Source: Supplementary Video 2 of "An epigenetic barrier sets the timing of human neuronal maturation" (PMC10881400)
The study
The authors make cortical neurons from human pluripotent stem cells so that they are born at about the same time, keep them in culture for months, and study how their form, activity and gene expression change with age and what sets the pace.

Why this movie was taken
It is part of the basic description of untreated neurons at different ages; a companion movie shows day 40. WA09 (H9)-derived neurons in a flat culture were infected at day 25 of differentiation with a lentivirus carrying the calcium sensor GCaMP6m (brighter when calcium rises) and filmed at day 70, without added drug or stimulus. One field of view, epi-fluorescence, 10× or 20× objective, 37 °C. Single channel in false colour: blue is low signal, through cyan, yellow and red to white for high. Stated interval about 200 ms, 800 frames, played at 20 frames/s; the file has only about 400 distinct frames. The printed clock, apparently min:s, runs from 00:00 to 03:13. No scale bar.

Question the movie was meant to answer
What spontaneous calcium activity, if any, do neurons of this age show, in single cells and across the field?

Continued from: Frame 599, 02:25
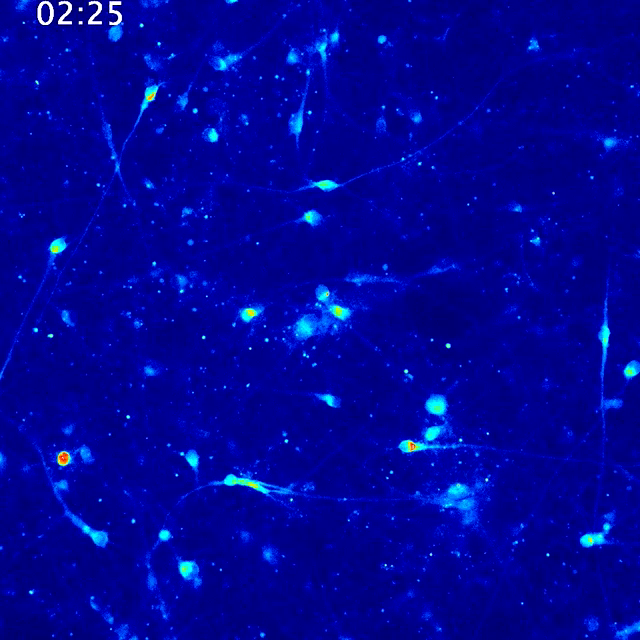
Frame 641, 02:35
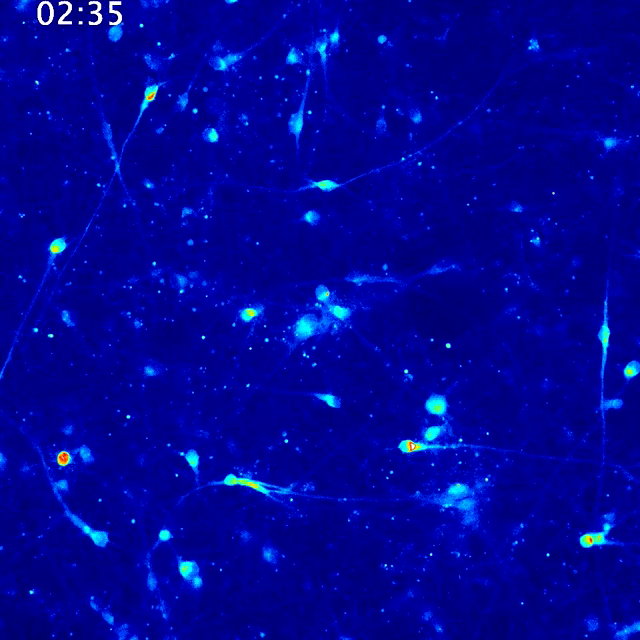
The network fires twice, just after 02:25 and again at about 02:31, six to seven seconds between bursts. At 02:25 the leaders go from rest to fully lit arbors in half a second, and by 02:29 the bipolar cell, horizontal-neurite neuron and lower-right marginal pair are still falling while the leaders are near baseline.

The 02:31 onset also takes under a second: the curved neuron, right-edge cell and lower-right cluster go from quiet to fully lit arbors, with the large round soma already rising. The smaller soma of the central cluster is slightly raised about half a second earlier, with the leaders still flat, as it was before 02:18. By 02:32 the leaders' arbors have mostly faded while the bipolar cell, large central soma and marginal pair peak, the pair now filling its own processes. This relay suggests that the leaders' brief output starts longer firing or slower-clearing calcium in the followers. No leader refires by 02:35.

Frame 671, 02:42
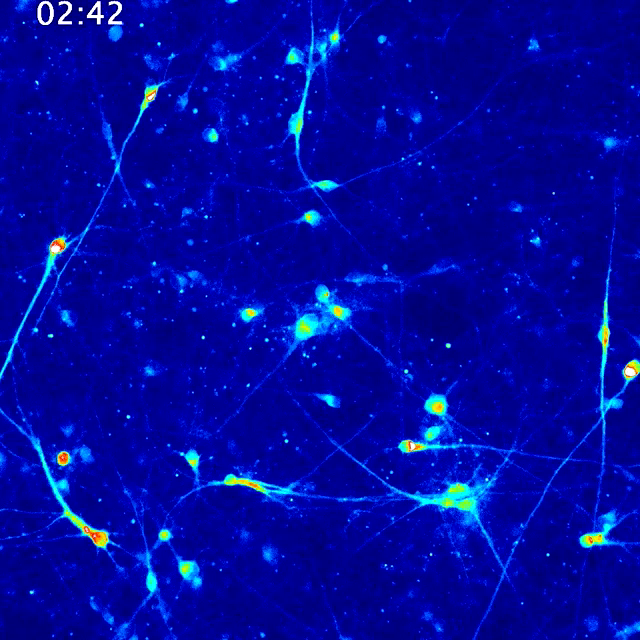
The network fires twice more, at about 02:37 and 02:42. It has now fired every five to seven seconds since 02:12, and almost every five to eight since the start. That steadiness looks more like a recovery cycle or regular drive than randomly timed triggers. In excitatory cortical cultures compared with simulations, synaptic depression and slower cellular adaptation together set the gaps, and strong excitability makes the bursting quasi-periodic (PMC3795681); neither is measured here.

The leaders have little visible build-up: the curved neuron, right-edge cell and lower-right cluster are quiet at 02:36 and 02:41, then fill their arbors within about a second. The left-edge neuron lights its long process with them; the process fades almost as fast as theirs, though its soma declines more slowly.

The horizontal-neurite neuron offers a clue about slow decay. At 02:39, with the leaders' arbors nearly dark, its thin neurite is still strongly lit, as is the bipolar cell's process. Thin processes should clear quickly, so this favours longer firing over slow somatic clearance, although sensor level and buffering could contribute. Its soma is still raised when the next burst arrives, so incomplete calcium recovery does not stop the network reigniting.

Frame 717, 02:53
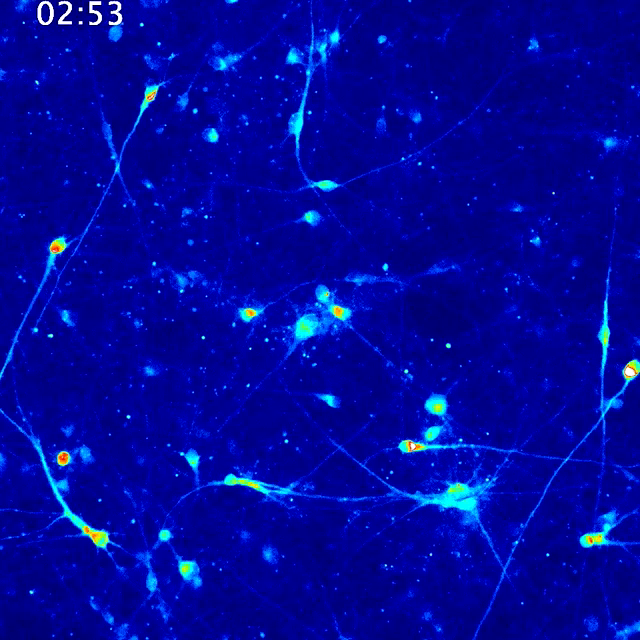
The network fires twice more, at about 02:47–02:48 and 02:53, so bursts still come every five to six seconds. The curved neuron's main process again loses most of its signal within a second of its peak near 02:48. The bipolar cell and lower-right marginal pair peak then and lose most of their calcium by about 02:51. The leaders show no build-up in the quiet that follows: even at 02:52 the right-edge cell and curved neuron are low, then fill within about a second. Whatever sets the interval, perhaps recovery of synapses or membrane excitability, therefore runs largely below what the leaders' calcium reveals.

Two other cells do move first. The smaller right-hand soma of the central cluster and the out-of-step cell beside it begin rising about half a second before the leaders at 02:53. They may help start this burst, or share an early input from elsewhere.

The central cluster is not one unit: its smaller soma rises early, while the large soma peaks about a second later. Touching cells joining at different times favours separate synaptic inputs over calcium spreading by contact. The out-of-step cell's neurite is lit past the cluster, so its weaker responses before probably reflected its changing state rather than missing connections.

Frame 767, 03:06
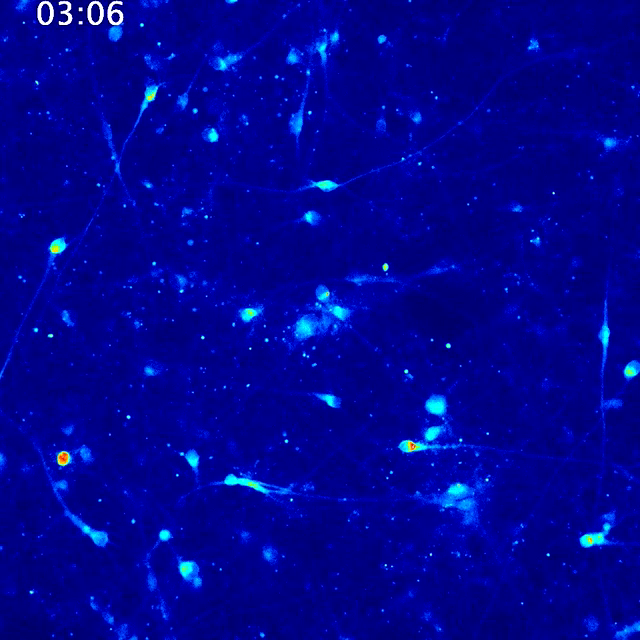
After the 02:53 burst the out-of-step cell beside the central cluster outlasts its neighbours again: it keeps climbing to about 02:55 with its neurite lit, while the leaders empty, and recedes by about 02:58. The network fires again at about 03:00, six to seven seconds after 02:53, then drains without refiring by 03:06. That wait is still within the usual range, so the rhythm has not broken. The out-of-step cell responds only weakly to this burst, as it did after its earlier long episode at 02:03.

The late-recruited small soma beside the upper tapered neuron is still low when the leaders' arbors are full, peaks about a second later, and is mostly cleared by 03:02. The horizontal-neurite neuron also lags, but keeps its neurite lit past 03:02 and its soma raised to 03:06. Late recruitment therefore does not dictate long firing; intrinsic excitability, synaptic receptors or calcium handling probably set each cell's duration separately.

The left-edge neuron fires with the leaders, yet its process is still lit after theirs have begun to fade and its soma declines over seconds, so early firing does not dictate brief firing either.

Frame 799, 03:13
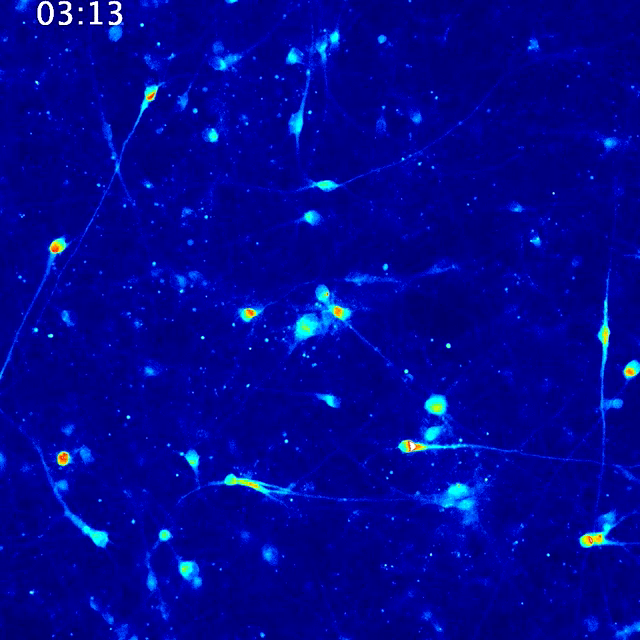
The network fires twice more, at about 03:06 and 03:11–03:12, so the five-to-seven-second rhythm holds to the end of the recording. Just after the first burst, the leaders' arbors are already fading while the bipolar cell, horizontal-neurite neuron and lower-right marginal pair are high. Most cells drain by about 03:10, and the leaders stay low at 03:11. Within about a second the curved neuron, right-edge cell and lower-right cluster refill their arbors, then largely empty by 03:13. Relative to baseline the curved neuron and right-edge cell rise about as much as early in the movie, while the lower-right cluster and large central soma rise somewhat less. With resting signal falling too, bleaching can explain part of that, so there is little sign of run-down and synapses and ion gradients probably recover between bursts.

The out-of-step cell rises with both bursts, more strongly in the second, while the small cell below the large round soma barely responds. Network recruitment thus changes over time in single cells.

Overall, these day-70 neurons show recurrent, field-wide synchronous activity without stimulation, with cell-specific onset and decay. Excitatory synapses remain the likeliest link, though untested here.

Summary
These human cortical neurons behave as a spontaneously bursting network. Spikes probably open calcium channels, GCaMP6m reports the rise, and excitatory synapses probably recruit other cells. The recording holds 32 field-wide bursts in 193 s, plus the tail of one at the start. They come every six seconds on average, mostly five to eight seconds apart, with one gap of about ten seconds (01:14–01:25). The curved neuron, right-edge cell and lower-right cluster usually fill their arbors first (00:50). The large round soma, bipolar cell and large central soma follow about half a second behind and peak up to a second later, and several cells stay raised for seconds (01:36). Most neurites darken before the next burst (02:25).

Bursting lasts to the end (03:13) with little run-down. Baseline and background fall, fastest in the first seconds, probably from bleaching or settling. The frames are about half a second apart, so onset order is coarse.

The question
Day-70 neurons show recurrent, field-wide, synchronous calcium activity without added stimulus, alongside some independent single-cell activity. The movie answers this clearly for this field: the median correlation between active cells is about 0.8. Solo rises at about 00:23, 00:54, 01:46 and 02:03 show that cells also act alone. The day-40 companion movie, measured the same way, shows many active cells but a median correlation near zero, so in these two fields it is synchrony, not activity itself, that differs.

It answers only partly how this arises. Synaptic transmission was not blocked and spikes were not recorded. In other human stem-cell cortical networks, glutamate-receptor blockers reduce network events (PMC6868015), which makes excitatory synapses likely here. One field at each age cannot establish maturation; that needs replicates.

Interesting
First, cells differ in both recruitment and duration. The leaders empty quickly, while the horizontal-neurite neuron keeps even its thin neurite lit. This could reflect subtype, synaptic receptors or calcium handling. I am confident of the pattern, less of the cause. Leading is also not sufficient: at 00:54 the lower-right cluster lit alone and no burst followed at once. Patch recording during imaging, then subtype staining, would test the first point; silencing leaders would show whether they drive bursts.

Second, the cell beside the central cluster fires late and long at 00:23, after 00:40, and at 02:03 and 02:55, responds weakly at 02:12 and 03:00, and slightly precedes the leaders at 02:18 and 02:53. Its excitability may change with its own firing. I am sure of the late rises, less of refractoriness. Recording it and triggering spike trains would test this.

Third, the six-second cycle has little visible build-up in the leaders' calcium, although the right-edge cell or the smaller central soma sometimes rises half a second or more early. Burst size did not clearly follow the preceding wait. Synaptic depression or cellular adaptation may set the interval, as in excitatory cortical cultures and models (PMC3795681), though this is a guess here. Faster voltage imaging, with drugs altering transmitter release or potassium currents, could separate these; glutamate-receptor blockers would test synaptic dependence.

